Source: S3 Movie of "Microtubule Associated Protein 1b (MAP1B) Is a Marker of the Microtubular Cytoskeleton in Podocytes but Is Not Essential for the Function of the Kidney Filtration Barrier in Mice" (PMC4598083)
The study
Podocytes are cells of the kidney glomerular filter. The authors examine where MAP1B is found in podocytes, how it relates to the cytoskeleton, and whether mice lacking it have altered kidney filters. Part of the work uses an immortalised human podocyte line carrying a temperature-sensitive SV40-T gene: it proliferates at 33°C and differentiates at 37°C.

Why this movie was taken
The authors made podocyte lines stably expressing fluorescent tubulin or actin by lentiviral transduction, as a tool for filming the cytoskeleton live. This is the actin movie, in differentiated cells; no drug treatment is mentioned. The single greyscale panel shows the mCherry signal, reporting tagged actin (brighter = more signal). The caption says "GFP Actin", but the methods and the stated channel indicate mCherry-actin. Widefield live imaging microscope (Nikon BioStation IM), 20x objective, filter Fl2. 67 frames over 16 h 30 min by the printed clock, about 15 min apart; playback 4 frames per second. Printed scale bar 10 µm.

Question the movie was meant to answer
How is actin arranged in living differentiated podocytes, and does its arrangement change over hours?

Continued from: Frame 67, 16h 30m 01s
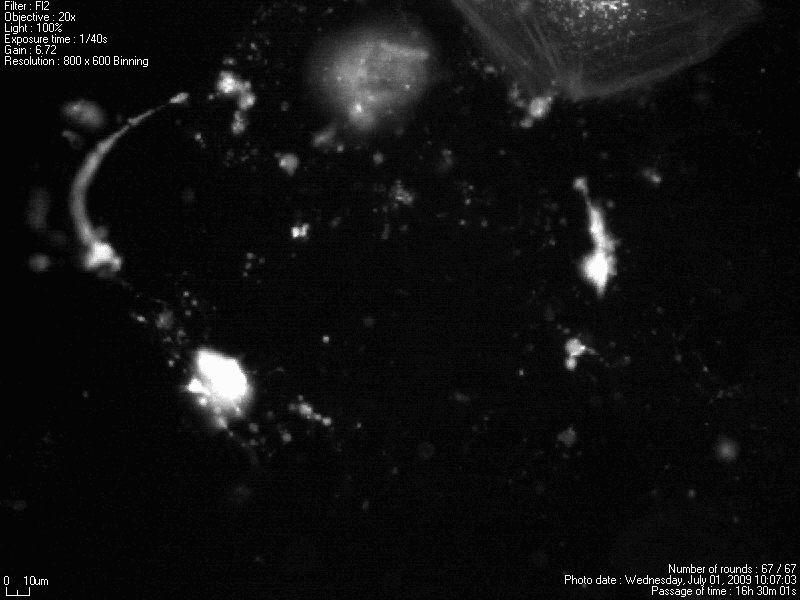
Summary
The podocyte carries contractile tension through stress fibres and edge bundles, probably anchored at adhesions and loaded by myosin II. It holds its spread shape only while protrusion and new anchorage keep pace with losses.

At 1h 45m it loses its pointed upper tip, and the nucleus recoils about 20 µm. From then to about 4h 30m, the upper-left lobe advances and fills with parallel fibres, while a thin sheet beside it spreads, tears and is refilled. Side margins collapse inward around 5h 15m and 9h and are rebuilt within about an hour or two. Between them, by 7h 45m, actin is concentrated in a lower cable and a concave side arc. The nucleus follows the advancing lobe.

Support then fails. Openings come and go between the lower fibres from 9h 45m, the side corner is lost by 10h 15m, the lower cable fades by 11h 15m, and the lower-side lobe recoils into a thick cord by 11h 45m. By 12h the cell is a compact body with trailing strands. At 16h 15m the body has detached from these and rounded up; by 16h 30m only a dim disc and separate bright fragments remain, most likely after death.

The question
The movie answers partly. Actin is arranged as long, nearly parallel or converging stress fibres, dense edge bundles and ruffled margins, clearest at 0h, 3h 15m and 7h 45m, with diffuse signal around the nucleus. This arrangement changes over hours: fibres disappear, new fields form behind advancing edges, and bundles change direction. The frames at 1h 45m, 5h 15m, 9h, 11h 45m and 12h show collapse within single 15-minute intervals.

Only one podocyte is followed closely, and late changes may reflect injury. Podocytes in the two tubulin movies, which carry the same printed start time, stay spread for all 16h 30m, so the collapse is not what every cell does in this culture; they carry a different reporter and were lit through a different filter. Myosin, adhesions and filament turnover are not labelled, so release, severing and disassembly cannot be separated. The movie does not test MAP1B's role.

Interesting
1. The podocyte opens holes between tensed fibres and closes some of them (3h to 4h 15m; 9h 45m to 11h 15m). The later ones reach about 500 µm² and can open or close within 15 minutes. Thin sheets may tear under tension and reseal by actin-driven spreading, as endothelial cells do with holes through their bodies (PMC5490010). I am moderately sure of the openings, less of the mechanism. A membrane marker with myosin II or Arp2/3 inhibition would test it.

2. The nucleus and nearby bright bodies generally move toward the advancing lobe, although the bodies lag around 3h 15m and the nucleus recoils when the upper tip is lost. This suggests coupling through tensed fibres and perinuclear cytoplasm, with moderate confidence. LINC-complex disruption and microtubule depolymerisation would test it; lysosomal markers would identify the bodies.

3. The collapsed podocyte's processes branch finely before fragmenting, and some pieces stay bright after the body rounds up and dims. They may be sealed fragments retaining actin; confidence is low, and death itself is inferred. Membrane-integrity dye, annexin V and photobleaching recovery would test this. Lower light doses and unilluminated controls would reveal whether illumination causes the failure.

